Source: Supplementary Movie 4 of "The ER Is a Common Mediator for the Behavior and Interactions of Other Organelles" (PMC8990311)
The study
The authors use confocal time-lapse imaging of living Arabidopsis seedlings with fluorescently labelled organelles to ask how plastids, mitochondria, peroxisomes and the endoplasmic reticulum are positioned relative to one another.

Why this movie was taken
It looks at organelles in tubular form. The published captions of Movies 4 and 5 appear to be swapped: the caption under number 4 describes apm1 peroxisomes and mitochondria, but the main text and the colours in the frames fit the elm1 line. On that reading, this is one non-stressed hypocotyl cell of the elm1 mutant, which is impaired in mitochondrial fission. Mitochondria carry GFP (green). YFP targeted to the plastid stroma marks plastids and their thin extensions, stromules (yellow). Chlorophyll is normally false-coloured blue in this paper, so plastid bodies may look whitish where signals overlap. Single panel, 129 frames, no printed clock. The paper's usual frame interval is about 1.9 s, but the timing of this file is uncertain. Scale bar 25 µm.

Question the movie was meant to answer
How do elongated mitochondria and plastid extensions move and lie relative to each other over time?

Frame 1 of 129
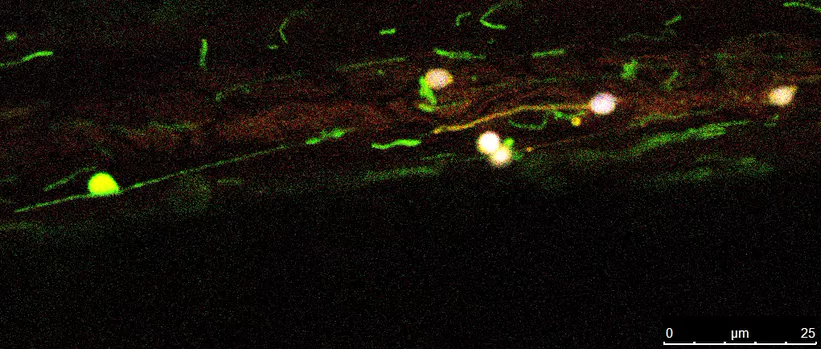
This hypocotyl cell keeps its organelles in a thin layer of cytoplasm pressed between the wall and a large central vacuole. In such cells, myosin motors on actin bundles are known to drive streaming, while plastids and mitochondria also contact the ER; none of these is labelled here. Mitochondria normally balance fusion against division. ELM1 helps place the dynamin-related protein DRP3A at division sites, so in elm1 fission is weak, though not abolished (PMC5666842), and mitochondria lengthen into tubules. Plastids extend stroma-filled tubules, stromules, bounded by their envelope. The movie asks whether these two kinds of tubule move and align together.

Both are already extended. Mitochondria, marked by GFP, range from rods of several micrometres to a very thin thread of roughly 50 µm, mostly lying along the cell's long axis as though following shared cytoplasmic tracks. That thread meets a rounded body over 4 µm across, without chlorophyll. Its YFP signal stands in the same proportion to GFP as in ordinary mitochondria wherever GFP is not saturated, so it is probably a swollen mitochondrion, like the giant ones described in waterlogged elm1 seedlings (PMC4585081). One round plastid, about 4 µm across, bears a stromule about 26 µm long, and a curved mitochondrion lies close beneath it. Other mitochondria sit against plastid bodies, including a touching pair; a faint YFP-rich filament with a bead about 6 µm from that pair may be a second stromule. A single frame shows proximity, not attachment; coordinated movement would be stronger evidence.

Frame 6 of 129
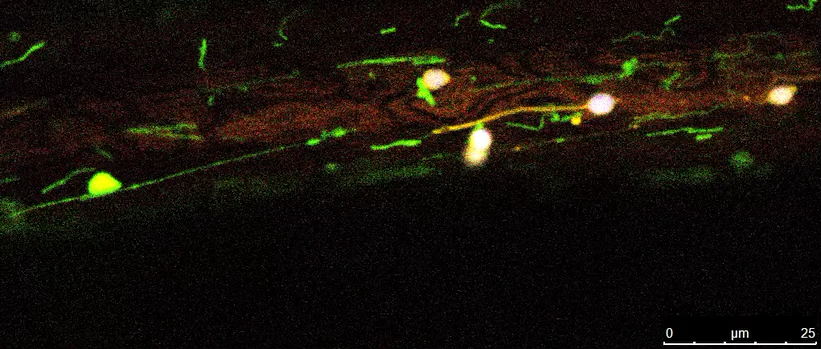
Organelle movement in this cell is selective: some organelles travel several micrometres per frame while neighbours hold still, so the cytoplasm is not flowing as one mass. Two mitochondrial rods run along the long axis past the upper plastid, the trailing one closes on the other, and both slide onto a fainter tubule that has lain still there since the start; together they now look like one strand of about 17 µm. With fission impaired this could be fusion, but overlap on a shared track, probably actin, looks the same. A faint, out-of-focus round body also sweeps along the cell margin.

Meanwhile the stromule keeps its length and course, and the kinked mitochondrion beneath it and the long thread barely shift, suggesting anchorage, perhaps to ER or actin. The touching plastids stay together but pivot by roughly 60°. Their mitochondrion stays close yet shifts from beside the lower plastid to the tip of the upper one, next to the stromule. That favours a sliding or renewable association over a fixed attachment, though rolling in depth could contribute.

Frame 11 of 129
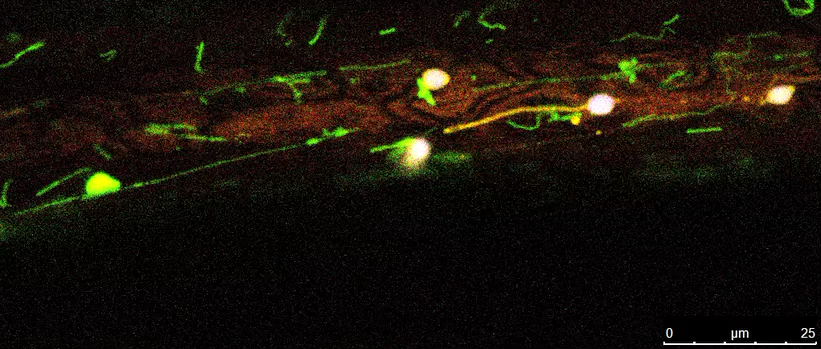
The touching plastids now travel as a unit and take their mitochondrion with them, the coordinated movement that a single frame could not show. The pair hardly moves at first, then runs along the stromule and beyond its tip, about 10 µm in all and up to roughly 3 µm per frame. Stop-and-go travel like this fits myosin pulling along actin. The mitochondrion stays at the plastid's edge throughout, so a tether or shared ER is plausible, though transport on one track would look similar. A YFP-rich bead on the faint filament behind the pair moves with it, always about 6–7 µm behind, which strengthens the idea that the pair has a thin stromule of its own. The pair then reaches a mitochondrial rod that has held still, and the two mitochondria overlap; fusion cannot be judged yet.

The long stromule does not follow. Its tip ends about 2 µm short of its earlier position while its plastid body stays put, suggesting slight retraction and only a passing encounter.

In the upper strand the two rods bunch up and move on, leaving the fainter tubule exactly where it was, which favours overlapping mitochondria over fusion.

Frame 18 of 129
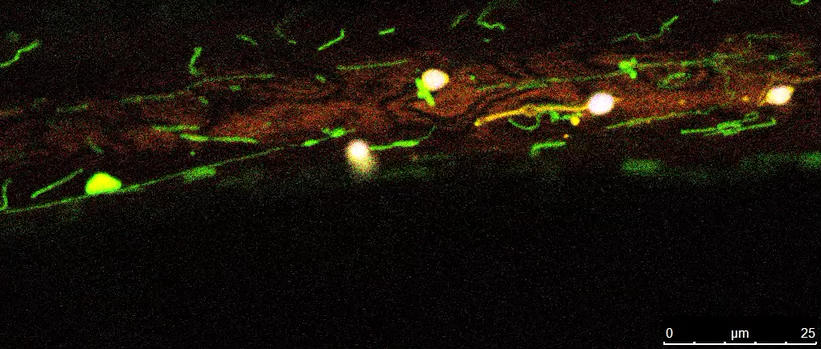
The travelling plastid pair loses its mitochondrion and passes over another without disturbing it. One mitochondrion runs ahead of the pair at nearly 6 µm per frame and leaves; it is most likely the former companion, so that association held only for part of the journey. The rod now trailing the pair is the one that held still before the plastids arrived: it keeps its place and its length of about 8 µm, so the plastids covered it and then uncovered it rather than pulling it. The two mitochondria that overlapped there were therefore not fused. Over the next 10 µm the pair slows and pivots, and its YFP-rich bead keeps following, 6–9 µm behind. That is better evidence of a physical link, probably a thin stromule.

The long stromule first extends slightly, then retracts about 6–7 µm within three frames, its plastid body stationary. Other Arabidopsis stromules retract quickly when their contact with the ER breaks (PMC10726010); here, with ER unlabelled, loss of an anchor or pulling force is a guess. A small eyelet opens in it about 9 µm from the plastid, well behind the tip. The curved mitochondrion stays beside the remaining length, so the two need not shorten together.

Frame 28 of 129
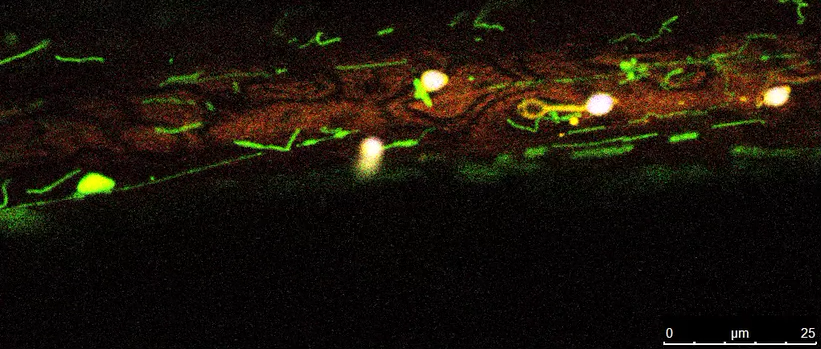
The stromule is retracting and reshaping its end independently of the mitochondrion beside it. Its tip pulls back another 5 µm or so within two frames, pauses, then withdraws into a ring about 4 µm wide, leaving some 11 µm of stromule including the ring. The ring grows from the eyelet that opened about 9 µm from the plastid while the tip was still some 8 µm beyond, and it holds that place as the tip shortens, so it is not simply a curled tip. The envelope there may be anchored: local bends in other stromules follow the ER beneath them (PMC10726010). It could also be a widened patch around something unlabelled. The curved mitochondrion beneath barely moves, so it follows neither change.

The plastid pair pivots and drifts about 2 µm back, covering the near end of the still rod it had just passed. The rod's far end does not move, so nothing suggests a pull between them. The YFP-rich bead stays near the pair, about 9 µm away.

Along the lower margin, mitochondria stream at roughly 5–8 µm per frame, bunching and separating as they pass still neighbours. Again, close overlap need not mean fusion.

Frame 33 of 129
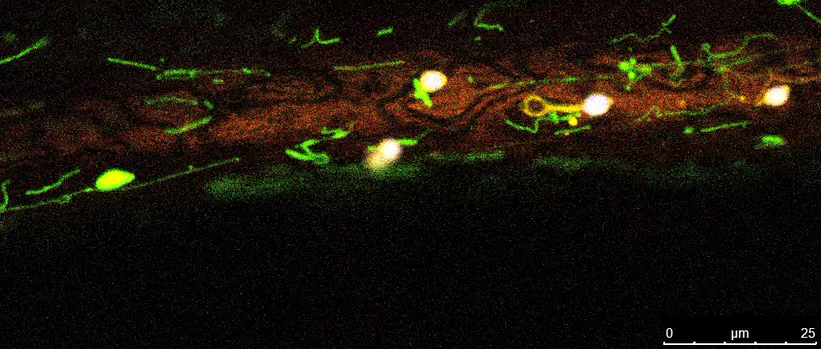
The rounded mitochondrion behaves like a separate organelle riding along the thin mitochondrial thread. It drifts back about 1 µm, then moves forward about 4 µm, mostly in the last two frames, with its trailing end drawn out along the thread. A fixed swelling of the thread would not travel like this, though a mobile swelling remains possible. A small bead on the thread runs some 6 µm in the same direction, starting slightly earlier, so both probably use one actin track alongside it. The thread's own tip had first slipped nearly 4 µm the other way, in two frames.

The plastid pair reverses about 3 µm over the still mitochondrial rod, which now shows on both sides of the plastid and has not moved, so the plastid is passing over it. The pair's YFP-rich bead moves back too, staying about 8 µm away, now on the leading side. Out-of-focus mitochondria stream past the opposite way, so bulk flow cannot explain the reversal.

Nearby, a kinked mitochondrion advances toward the pair and folds, while another straightens as it travels. The ringed stromule and its neighbouring mitochondrion hold still, consistent with local anchorage.

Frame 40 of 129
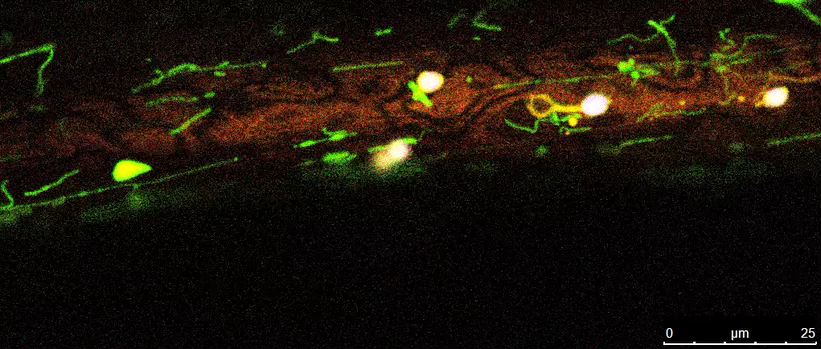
The rounded mitochondrion leaves the thin mitochondrial thread, so it is not a swelling of that thread. It pivots as its trailing end frees itself, travels about 3 µm and ends with a gap of roughly 1 µm, while the thread stays continuous beneath it. It is more likely a separate, swollen mitochondrion that changed tracks or lost a transient contact.

Mitochondrial junctions also prove movable. At the far end of the cell, a thin tubule appears across a straight mitochondrion; their crossing point slides about 6 µm in three frames until the two form a sharp elbow. A stable branch should not migrate like this, so sliding contact is likelier than fusion. Nearby, a straight mitochondrion slides into a neighbour, bunches, then extends at a new angle.

The folded mitochondrion near the plastid pair opens into a short spindle, while the pair advances only about 1 µm. The stromule ring persists, shifting slightly toward its plastid.

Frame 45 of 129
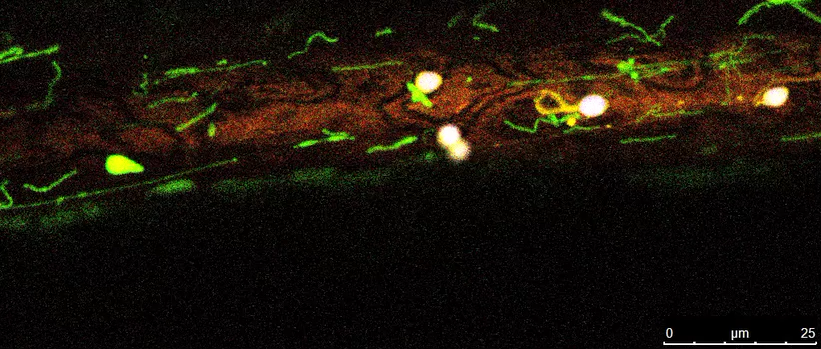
The plastid pair moves off the mitochondrial rod it had been lying over, and the rod proves never to have been attached: it lies in the place and at the length of about 8 µm it had before the plastids first reached it. For two frames the pair barely moves; it then pivots by roughly 90° and leaps about 5 µm in one frame before slowing again, consistent with release from a local hold followed by a myosin-driven run. The gap to the rod widens to roughly 3 µm. By contrast, the YFP-rich bead goes with the pair and stays about 7 µm ahead of it, on a faint filament that reaches the lower plastid. A bead that keeps its distance both behind and ahead is best explained by a thin stromule, perhaps pulled near its tip. Meanwhile, another mitochondrion accelerates the opposite way to about 7 µm per frame, again indicating separate tracks.

At the far end of the cell, the sharp mitochondrial elbow separates into two tubules. This supports contact rather than fusion, although residual fission in elm1 remains possible.

The stromule ring shifts about 1.5 µm toward its plastid and becomes a wider, irregular loop, while its neighbouring mitochondrion barely moves.

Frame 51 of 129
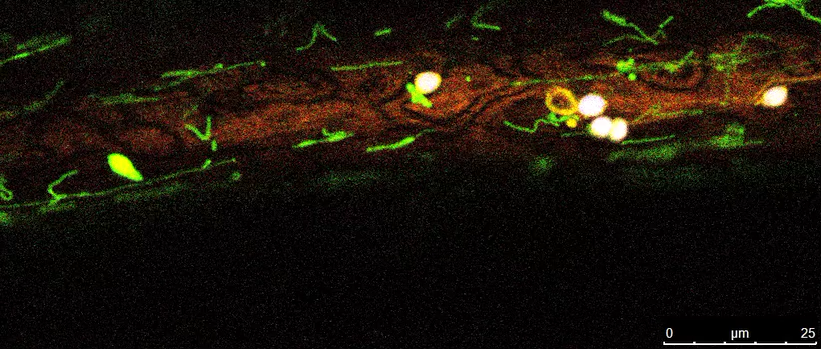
The plastid pair makes its longest run so far, and passing close to other tubules does not carry them along. After a hesitant frame it covers about 25 µm, peaking near 6 µm per frame and slowing to about 3, while pivoting roughly 45° toward its direction of travel. This fits myosin-driven travel along actin. The pair's YFP-rich filament stretches ahead of the lower plastid, with its bead still about 7 µm in front at the start, so the plastids run in the direction in which this probable stromule already points. The curved mitochondrion is briefly covered, then reappears nearly unchanged, so proximity alone does not couple them. A thin mitochondrion does trail the pair, its rear end advancing about 6 µm per frame. A tether or shared track could explain that, but overlap with another, stationary mitochondrion obscures its course. Just deeper in the cytoplasm, an out-of-focus body goes the opposite way at about 10 µm per frame.

The stromule loop rounds up and closes on its stationary plastid by about 2 µm, so its neck all but disappears; retraction evidently continues with the loop intact.

The rounded mitochondrion swings its tapered end back to the mitochondrial thread, consistent with renewable contact.

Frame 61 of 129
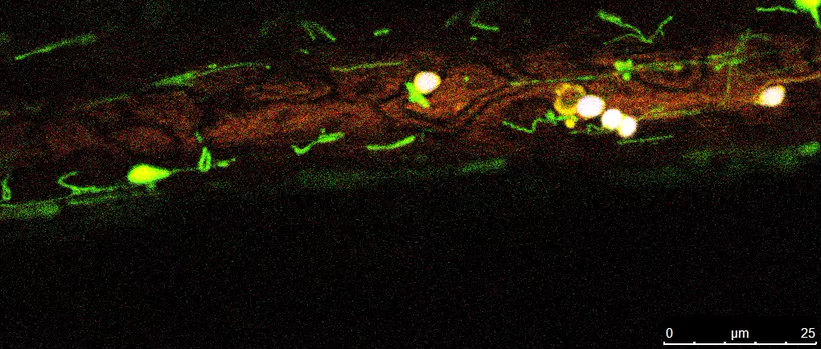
A mitochondrion folds back on itself, showing that a tubule kept long by weak fission can still bend sharply. Beside the far end of the thin thread, an open V closes within two frames into a hairpin. Its arms then appear to meet, leaving a narrow loop about 3–4 µm long with a short tail. Opposing pulls or sliding along actin could fold it; end-to-end fusion and simple overlap look alike here.

The rounded mitochondrion keeps its tapered end at the thread while barely moving, then swings into line and advances nearly 3 µm, mostly in the last two frames. Renewed contact thus precedes travel, as if it reboarded a track alongside the thread. A small GFP-positive bead approaches it along the thread from the other direction and meets its underside as this advance begins, perhaps docking there.

The plastid pair's long run has ended beside the stromule-bearing plastid, where it only pivots roughly 25° and drifts 1–2 µm. The stromule loop edges about 1 µm closer to its plastid, becoming less regular, while the nearby curled mitochondrion largely holds position, again showing independent remodelling.

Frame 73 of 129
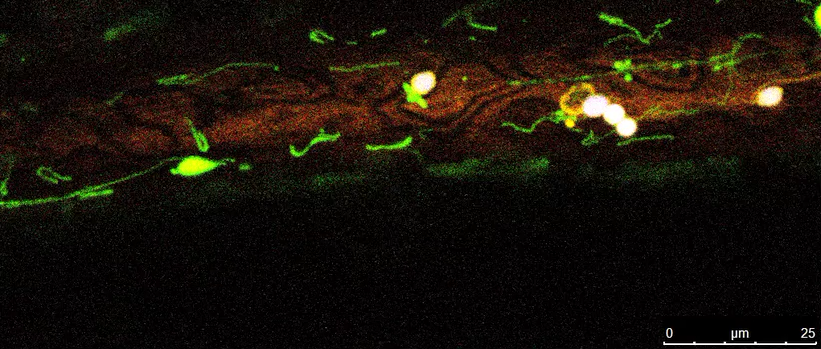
The rounded mitochondrion keeps moving along the thin mitochondrial thread in bursts, as expected for intermittent motor pulling on a shared track. It creeps at about 0.5 µm per frame, runs, almost pauses, then covers roughly 3.5 µm in the last two frames, about 8 µm in all. The bead that met its underside stays on it as a bump. The thread behind it shifts sideways and ends up along its upper edge. This could reflect a pull through a contact, although both may ride a moving actin strand.

A hooked mitochondrion beside the thread lifts clear and folds into a narrow hairpin, so bending recurs in these long tubules. The first hairpin keeps its loop; its base moves about 2 µm off the thread's line as the rounded mitochondrion arrives, perhaps by pushing or its own transport. Another rod slides along the thread at about 3 µm per frame, then stalls.

The stromule-bearing plastid, stationary until now, shifts about 1 µm against the pair. Its loop moves with it and stays open but irregular, so they remain mechanically coupled.

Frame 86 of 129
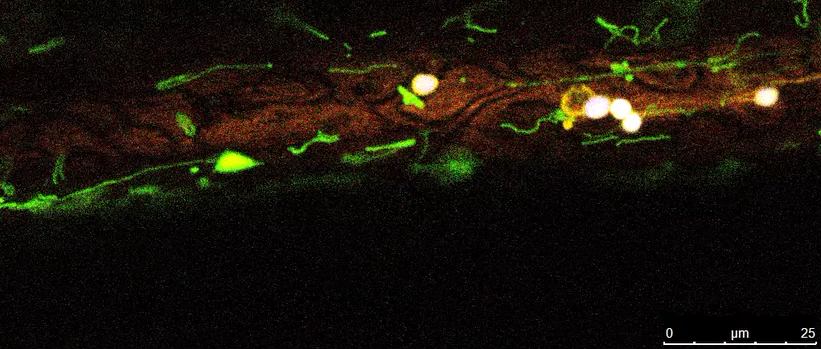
The rounded mitochondrion completes its run and then slips back, so its motor-driven transport along the thin mitochondrial thread is reversible. It advances about 8 µm, fastest midway at nearly 2 µm per frame, stalls, then retreats 1–2 µm. The thread remains continuous up to its rear, and the kink behind it smooths out. That favours a pull through contact, although it may simply be uncovering thread it had hidden. The bead that had met and ridden on its underside comes off at its trailing edge and stays behind, a carried organelle being released, so its contacts too are temporary.

A mitochondrial rod beside the thread runs the opposite way at about 3 µm per frame, implying oppositely oriented actin filaments or separate tracks. The hairpin near the rounded mitochondrion compacts into a short, narrow ring and then holds still.

The plastid pair shifts only about 1 µm; the stromule loop persists against its plastid. Beneath them, a hooked mitochondrion straightens and lies nearly end to end with another, without evidence of fusion.

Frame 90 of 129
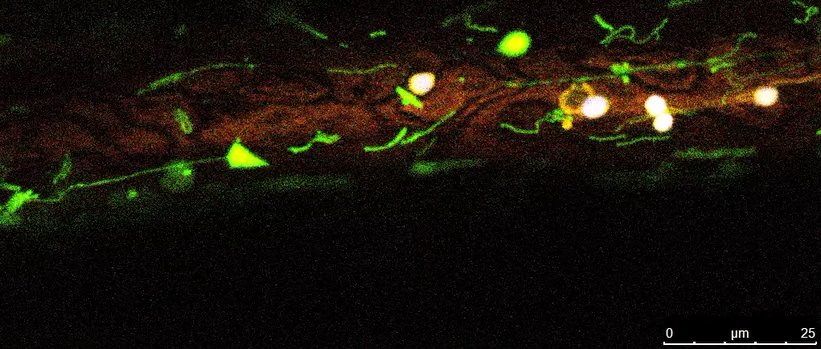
The plastid pair leaves the stromule-bearing plastid, showing that their contact, too, is reversible. It travels nearly 6 µm, fastest at first (about 2 µm, then 1–1.5 µm per frame), with only a slight pivot. The neighbouring plastid, its loop and the curled mitochondrion stay put, so no firm tether pulls them along. Ahead of the pair, patches of a YFP-positive strand point to the next plastid, so it may be moving along or being drawn by a stromule. The thin tubule that emerges behind it lies where one lay before the pair arrived, so it was probably just uncovered.

A second rounded, GFP-rich body rises into focus while travelling alone at about 6–7 µm per frame, passing a zigzag mitochondrion without displacing it. While dim, its YFP signal has the same low proportion to GFP as in ordinary mitochondria, and it climbs only where GFP saturates, so this is probably another swollen mitochondrion.

The first one becomes triangular and advances 1–2 µm, still meeting its thread, while a third, out of focus, streams past the opposite way at about 10 µm per frame. Between these regions, overlapping mitochondria slide apart into nearly end-to-end tubules, again favouring contact over fusion.

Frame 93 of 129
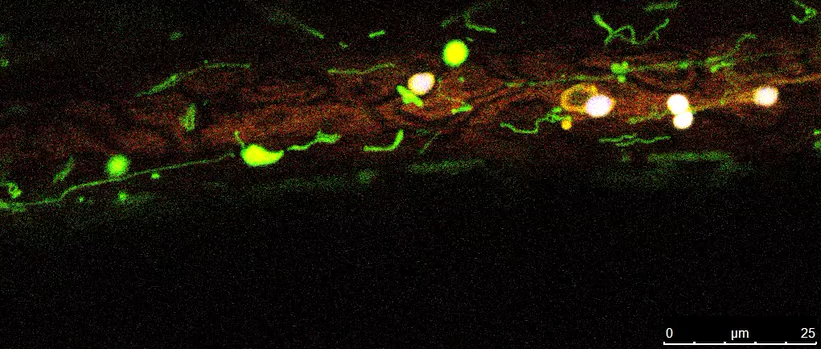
A mitochondrion threads around a sharp bend toward a stationary plastid, as expected for a flexible tubule following a curved track, probably actin. Its thick rear advances nearly 10 µm, at about 2.5 µm per frame and then 4–5. A faint, thin front reaches the plastid's edge and stays there in the last frame while the rear closes up to the bend, so the front may have caught at a contact, although it is too dim to exclude a second tubule. The plastid and its adjoining mitochondrion do not move.

Two swollen mitochondria brake abruptly. The second, passing above this plastid, drops from over 7 µm per frame to about 1, rounding up with a gap still separating them. The third, the one that had streamed past out of focus, comes into focus beside the long thread and slows from about 6 to under 2 µm. Loss of motor pull or a new anchor could explain either.

The first, at the thread's end, rounds out of its triangle as it advances about 3 µm, leaving a thin tubule at its rear. The plastid pair continues nearly 4 µm, slowing, and a YFP-positive strand now runs unbroken from it to the next plastid, about 10 µm away.

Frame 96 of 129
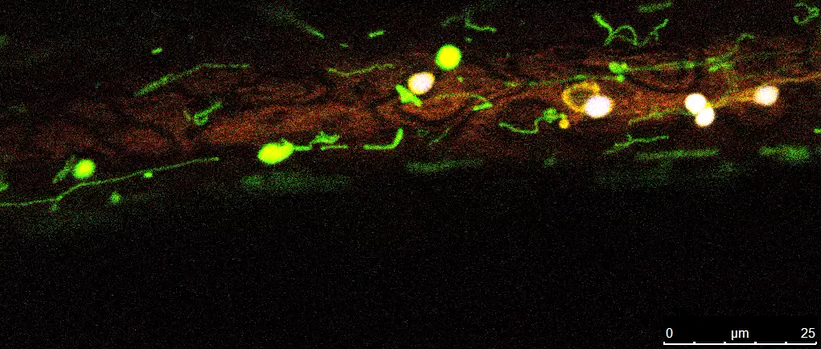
The first rounded mitochondrion separates from the long mitochondrial thread, so their prolonged association is reversible. It advances nearly 3 µm in two steps with a pause between them. Meanwhile the thread's tip draws back about 2.5 µm, fastest during that pause, widening the gap to roughly 7 µm. A bead beside the thread shifts back about 1 µm too. Recoil after release is possible, but the tip moves while the rounded mitochondrion is halted, so the thread's own transport or a slip out of focus would also fit. The third one, beside the thread, keeps its earlier direction, creeping about 1 µm per frame before covering almost 4 µm in the last, again indicating independent motor runs.

Above them, a narrow mitochondrial loop turns and opens into a ring about 2 µm wide with a 4 µm tail, probably a tubule coiled on itself; self-fusion is possible.

The plastid pair creeps another 3 µm toward the next plastid, pivoting slightly, and the YFP-positive strand between them brightens as the gap closes to about 7 µm, as a shortening stromule would. The stromule loop stays with its own plastid.

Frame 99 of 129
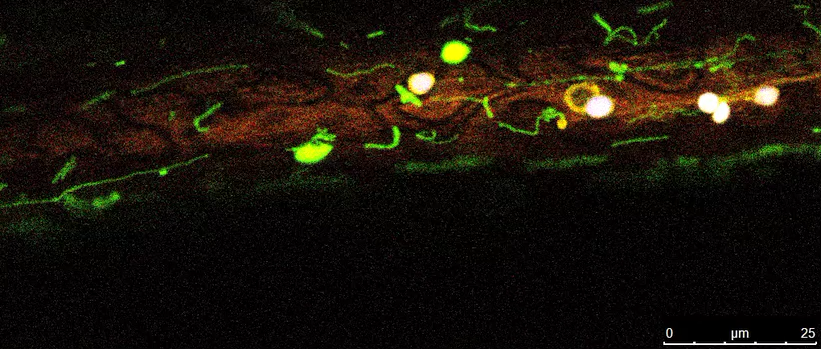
Mitochondrial loops in this cell can be undone: the ring with a tail uncoils in one frame into an open hook and stays that way, so a coiled tubule now fits better than the self-fusion I allowed for.

The first rounded mitochondrion speeds up to about 2 µm per frame, covering some 6 µm, and slides under or over a crumpled mitochondrion ahead. That mitochondrion stays roughly in place and looks more bunched, so contact may compress it, or the rounded one may hide part of it. The third rounded mitochondrion runs the opposite way past a short mitochondrial rod, at about 6 µm per frame, and leaves view; the rod stays put. Passing contact again does not mean capture.

The thread's tip withdraws another 1.5 µm or so while its bead first slips back, then runs forward nearly 4 µm. Their opposite motion weakens the idea of shared recoil and favours separate transport.

The plastid pair creeps about 2 µm, slowing and pivoting slightly; the YFP-positive bridge to the next plastid is now about 4 µm long and still brightening. The stromule loop persists.

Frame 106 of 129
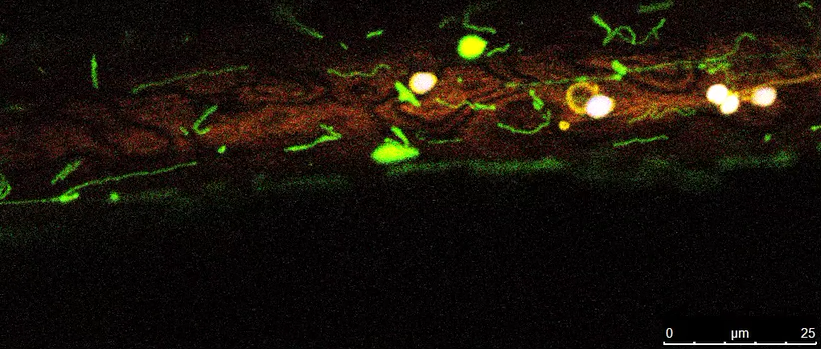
The first rounded mitochondrion passes from one mitochondrion to the next without towing either, which suggests brief contacts along its track. It covers about 13 µm net, peaking near 5 µm per frame, slows, then slips back 2 µm. The crumpled mitochondrion stays behind and extends to roughly 8 µm as soon as it is cleared, so it was hidden or confined only briefly. At the hooked mitochondrion the rounded one halts; the hook's upper end stays fixed while its lower arm shortens into a V, bent or partly covered.

The bead also runs off the long thread's tip, ending 4–5 µm beyond it, so it is a separate small organelle rather than a swelling of the thread.

A thin mitochondrion probably slips past a stationary plastid at about 4 µm per frame and overtakes the neighbouring second rounded mitochondrion, which then starts the same way at about 2 µm per frame; a shared actin track would explain this. Near the stromule loop, itself unchanged, the curled mitochondrion uncoils into an arc and a separate upright piece, by fission or because two tubules had lain together.

The plastid pair closes to about 2 µm from the next plastid, joined by a short, broad YFP-positive bridge. Optical continuity need not mean shared stroma: photoconversion work found no exchange between touching plastids (PMC4719081).

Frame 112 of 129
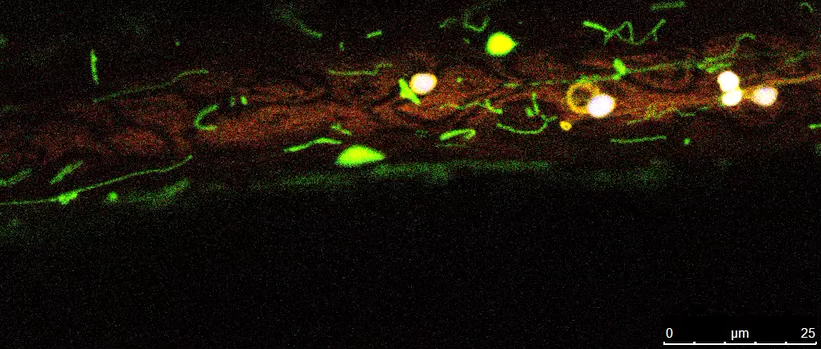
The hooked mitochondrion and the first rounded mitochondrion part in opposite directions, so their meeting was another reversible contact. The hook moves first: its V folds down into a flat hairpin aligned with the cell's long axis and travels nearly 10 µm, peaking at about 2.5 µm per frame. The rounded one holds almost still for four frames, then runs back toward the long thread, about 2 µm and then 4 µm. Because the hook leaves while it is halted, neither tows the other; oppositely directed motor runs on separate actin tracks are likelier. The hook had been bent rather than merely hidden.

The second rounded mitochondrion advances roughly 4 µm, stalls and keeps a small point at its leading side, perhaps a local membrane pull. The bead off the thread travels another 8 µm, slowing beside a curved mitochondrion. A thin tubule slides 6 µm toward an upright rod, keeping its length of about 17 µm without displacing the rod.

The plastid pair pivots roughly 35° beside its neighbour, still joined to it by the short YFP-positive bridge, which seems to act as a hinge. The stromule loop persists.

